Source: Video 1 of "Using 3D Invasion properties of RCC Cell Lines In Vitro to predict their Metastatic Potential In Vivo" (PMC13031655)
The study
The authors compare three human RCC lines (786-O, RCC7 and RCC10) in 2D assays, as 3D spheroids embedded in a hydrogel, and in chick, zebrafish and mouse models.

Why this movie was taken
It belongs to the 3D spheroid assay, with one video per cell line; this one is 786-O, a patient-derived line lacking functional VHL. No drug treatment is indicated. Spheroids were made by coating cells with magnetic nanoparticles, seeding 3000 per well and culturing for 3 days, then embedded in collagen I (3 mg/ml) plus fibronectin (10 µg/ml) with DMEM-F12 added on top. Single grey-scale panel that looks like transmitted light; no fluorescent marker is shown. Filmed in a CELLCYTE X at 4X, one frame per hour; the printed clock runs from 00:00 to 168:00 (hours:minutes, 7 days). Scale bar 100 µm. No structures are labelled in the frames, and the out-of-focus objects are not identified.

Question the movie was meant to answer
How do 786-O cells in an embedded spheroid behave over a week in the surrounding matrix; do any move into it, and if so when, how far and along what kind of paths?

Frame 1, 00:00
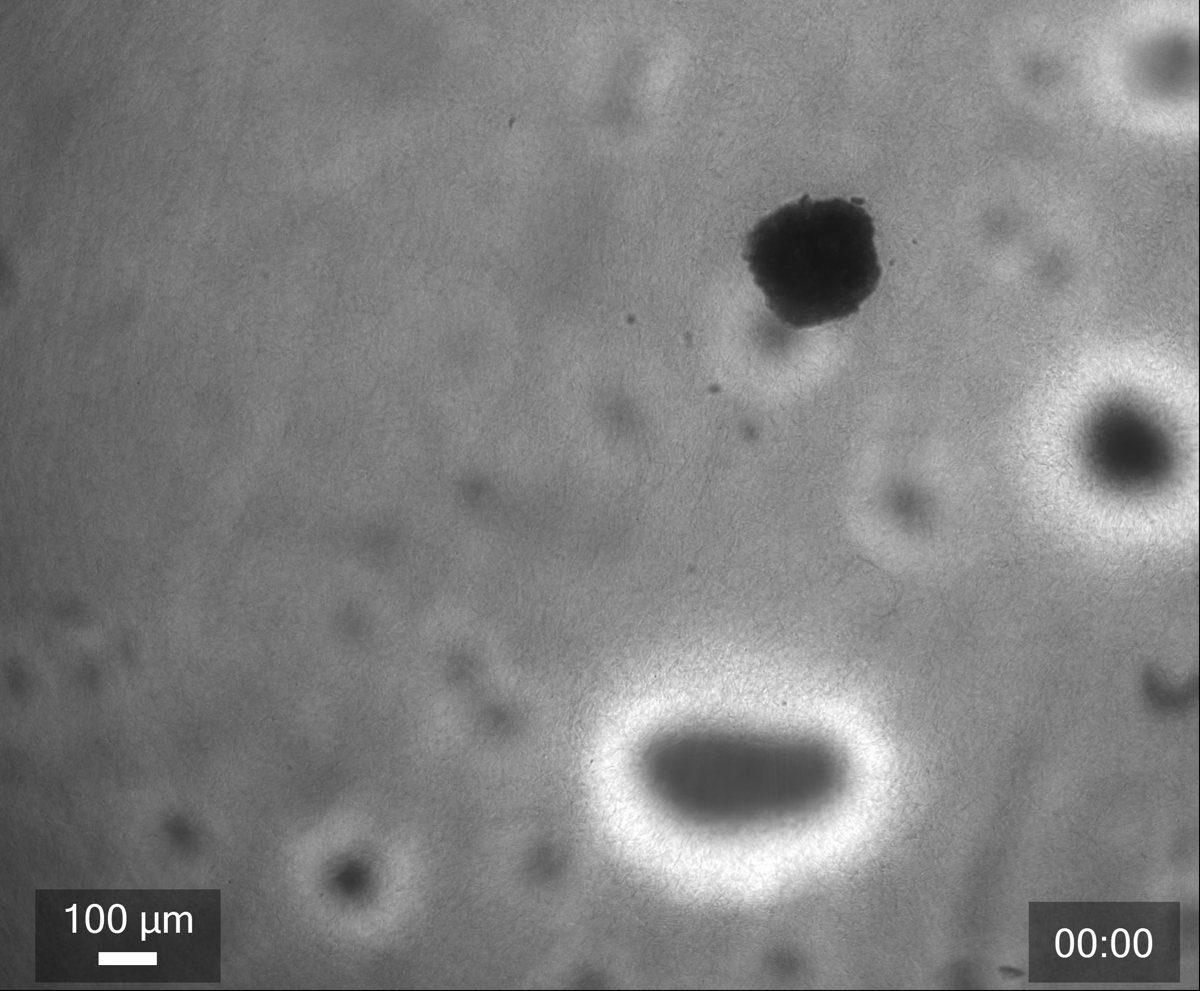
The system is a ball of 786-O renal carcinoma cells held together by cell-cell adhesion and embedded in a collagen I gel containing fibronectin. 786-O cells lack functional VHL, so in other work they keep HIF-2α stable even with oxygen present, a state linked to angiogenic and invasive gene programmes. To leave the spheroid, a cell must loosen its contacts with neighbours, grip the collagen and fibronectin through integrins, pull with actomyosin, and either squeeze through the gel pores or cut the fibres with proteases such as MMPs. The week-long film asks whether these cells do so, and whether they travel singly or as connected strands.

At time zero the cells are still a closed aggregate, about 230 µm across. Stacked cells, and probably their magnetic nanoparticles, block the light, so the interior cannot be read. The margin is sharp and slightly knobbly, with a few rounded cells or small clumps on its surface, but no spikes or strands enter the matrix. The surrounding gel has a fine, fibrous texture with no obvious tracks radiating from the spheroid, so the cells have not visibly remodelled it. The blurred dark bodies lie at other depths; some may be further spheroids or loose aggregates, so cells appearing near them later need not come from this one.

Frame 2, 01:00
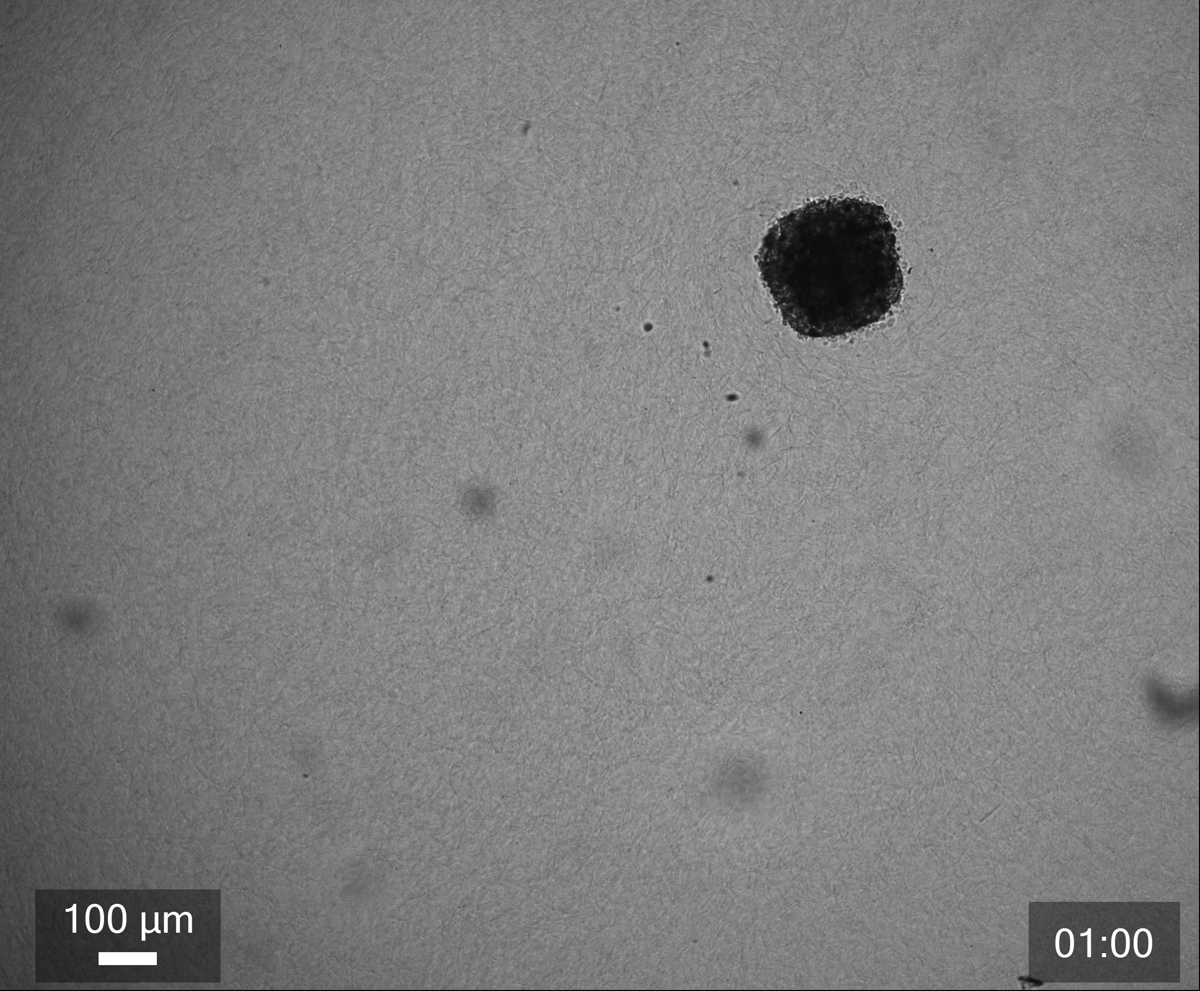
The 786-O spheroid is still a closed aggregate, and no cell has visibly entered the collagen in the first hour. Its outer cells now show as a granular rim of small rounded bodies. They could be surface cells, blebs or loosely attached debris, but none has a protrusion reaching into the gel. The outline measures roughly 250 µm across instead of 230 µm, but sharper focus on the rim could account for that, so it is not evidence of growth or spreading.

The spheroid and nearby specks moved together by about 30 µm, which points to gel settling or a stage shift, not migration. The collagen now appears as a dense mesh of short fibres, with no clear radial alignment that would indicate cell traction.

The large blurred bodies have faded to smudges in the same hour that the spheroid margin became sharp, so the focal plane has probably shifted toward the spheroid. Those bodies lie at other depths and remain unidentified; their fading is not evidence of cells dispersing.

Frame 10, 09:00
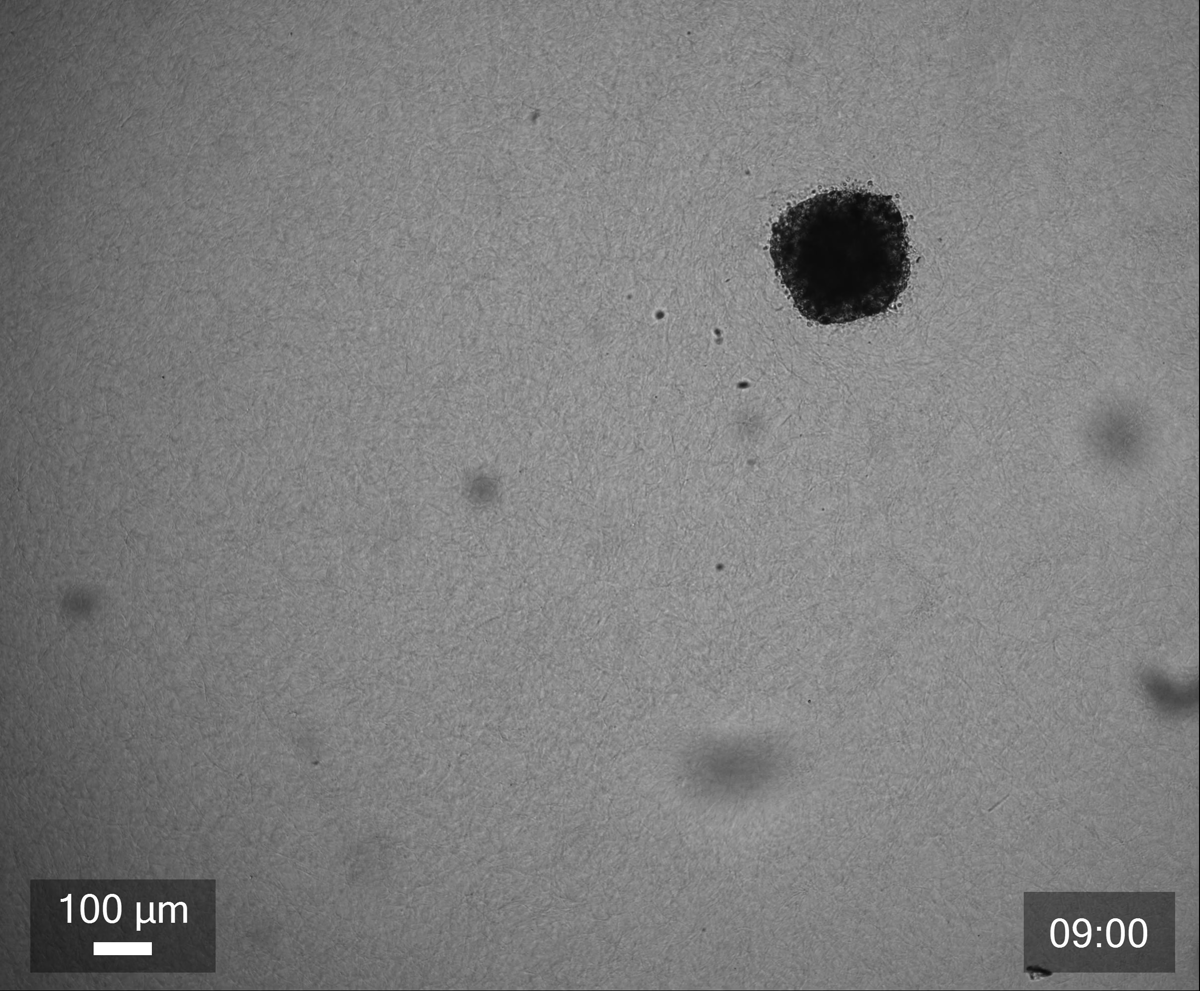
The 786-O spheroid is tightening slightly rather than invading: by nine hours no cell has visibly left as an elongated migrant, and no strand enters the collagen. Its dense body has shrunk gradually, from about 250 to 235-240 µm across. A change this small could partly reflect focus, but its steady course fits compaction, probably through continued cell-cell adhesion and actomyosin contraction. The outer cells look more separately resolved, and rounded bodies stand out around the rim, mostly on the upper side. These could be loosening surface cells, blebs or dying cells; without matrix-gripping protrusions they are not evidence of invasion.

The collagen around the spheroid has stayed in place to within about 2 µm, and the specks in it kept their distance, so the cells are compacting among themselves without yet dragging the matrix inward. They may still be building integrin adhesions or the proteolytic activity needed to enter this dense mesh, but neither is visible.

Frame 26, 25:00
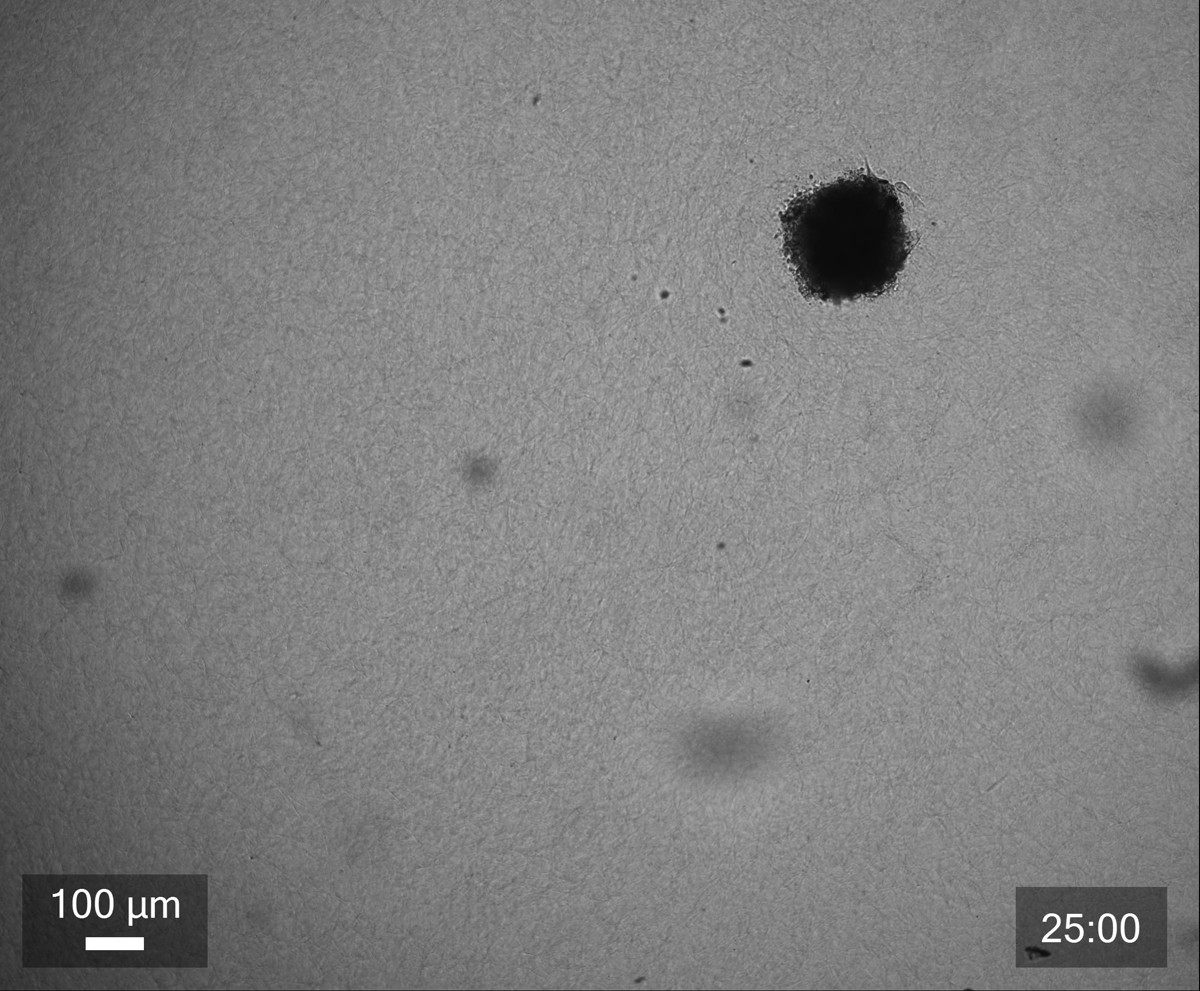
The first 786-O cells are now probing the collagen, and the spheroid has begun to pull on it. By 16:00 a tapered protrusion reaches out from one flank. It is shorter at 20:00, extends again to roughly 70 µm by 22:00 as a spindle-like cell or cell pair, and has drawn back to about 45 µm by 25:00. Other surface cells near the top edge have put out a thin spike and a curved, elongated process. This push-and-retract behaviour suggests that actin-driven protrusions grip the fibres through integrins but cannot yet pull the cell body free, held by neighbours or by pores not yet widened by proteolysis.

No cell has clearly detached. The dense body has compacted further, to about 215-220 µm, while the gel texture around it has crept inward since 09:00, by about 12 µm on the probing side and 6 µm on the other, fading to nothing in the far gel on that other side. Contraction of collagen toward a spheroid is known from other tumour models (PMC7854660), so actomyosin pull through matrix adhesions is the likely cause, although general gel shrinkage may add to it. The rounded rim bodies remain ambiguous.

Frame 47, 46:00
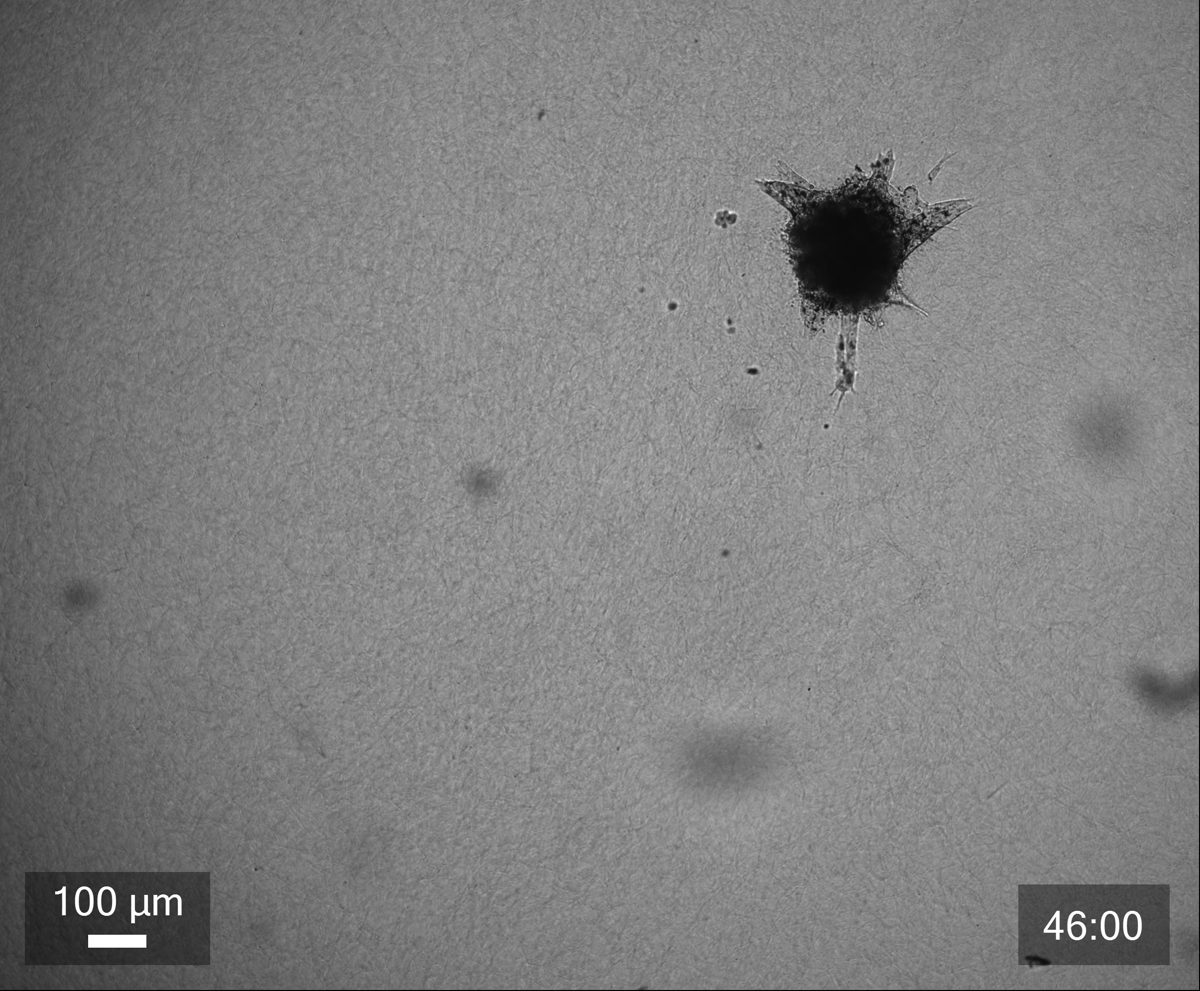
The 786-O cells have moved from probing to invasion, mainly as strands still joined to the spheroid, while the first single cell has broken away. By 28:00 they have formed a wedge on one flank and a spike near the top. Some processes come and go, but others thicken into stable prongs. On the underside, a thin process at 36:00 gains a branched, spindle-shaped cell by 39:00, then widens into a strand reaching about 150 µm by 46:00. This order suggests that a leader pulls on fibres with its forked tip while followers use its path, perhaps widened by MMPs. Dark granules in the strands may be carried nanoparticles.

On the left flank, a cell that has been extending and withdrawing forked processes since 38:00 pulls free at 44:00, stretches into a two-ended spindle at 45:00, and rounds into a lobed cluster at 46:00. It may be entering division, or it may have lost its grip. A slender cell near the top also looks detached.

The collagen is drawn in by a further 17 µm on one side and 5 µm on the other, so the strands invade a matrix still under inward pull. The dense core has stopped compacting and stays near 200 µm.

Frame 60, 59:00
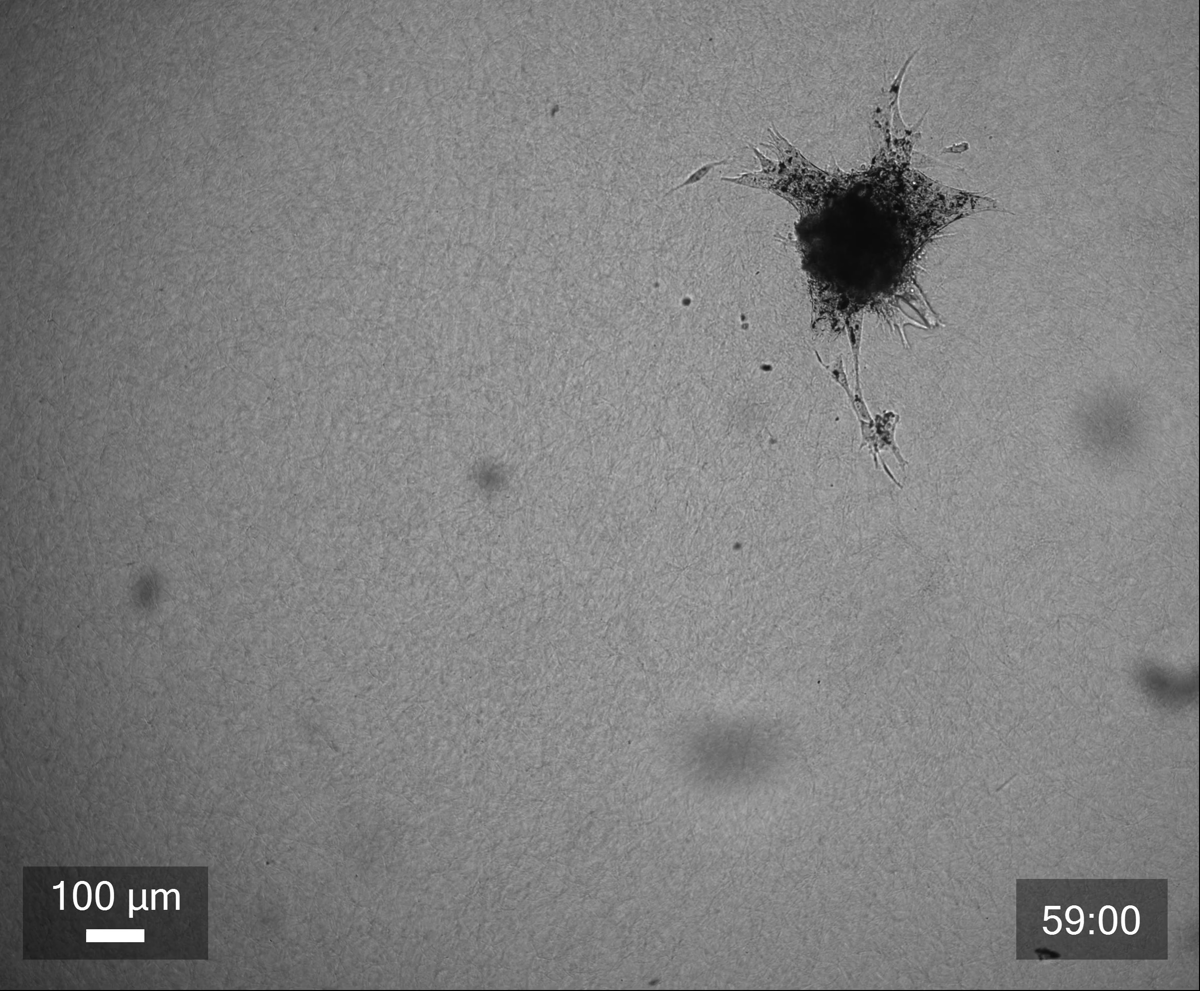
The 786-O cells are now extending their invasion as multicellular strands, while a few move singly. The underside strand has roughly doubled its reach, to about 300 µm. Its granule-laden tip rounds up near 52:00, then advances with forked processes while the stalk behind thins and a second process joins beside it. This fits a leading cluster pulling on collagen while adhesion to followers is stretched, though not broken. The top prong also lengthens, to about 190 µm, mostly after 52:00, and broad granular shoulders spread from the core, which holds near 200 µm. The gel still creeps inward, by about 10 µm, but now almost only on one side.

Loose cells move less directly. The lobed cell at 46:00 becomes two cells joined by a thread at 47:00 and apart by 48:00, as expected of a division completed outside the spheroid. One appears to rejoin the spheroid flank by 52:00; the other contacts a prong, rounds and re-spreads near its tip. The loose cell near the top repeatedly elongates and shortens with little net travel, so detachment alone does not ensure persistent migration.

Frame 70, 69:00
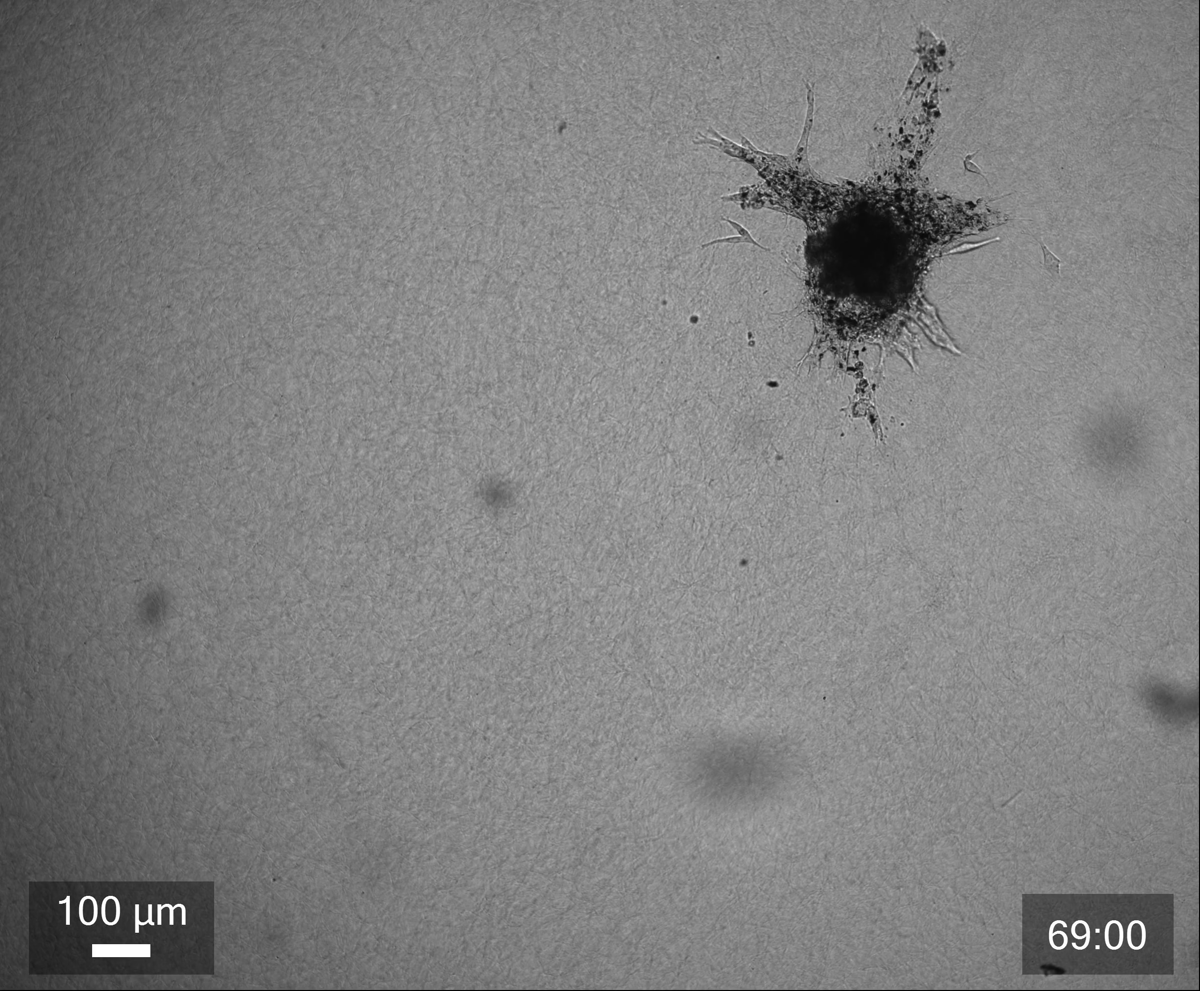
The 786-O cells are now breaking and remaking their links, so invasion is reversible rather than steadily outward. The underside stalk, already stretched thin, gives way around 62:00 and leaves the leading cluster isolated, joined only to a small spindle cell. Instead of escaping, the cluster stretches back toward the spheroid while its front ends still hold, contacts it by 66:00-67:00, then gives up its front, ending as a granule-filled strand reaching about 220 µm, down from 300. It probably re-used the loosened collagen track, with cell-cell adhesion re-forming on contact; an out-of-focus link could also have reeled it in.

Elsewhere outward movement continues. The top prong gains roughly 70 µm and fills with granular cells, suggesting followers are streaming along it. The right-hand prong sends out a fine process by 64:00; a slender cell lies beyond it by 66:00, is tethered by a long thread at 67:00, and looks separate at 69:00. A forked cell also leaves the left flank, whereas the loose cell outside the upper-left prong appears to merge with it by 64:00.

A translucent gap has opened under the dense core by 69:00, the first sign that the opaque mass itself is losing cells.

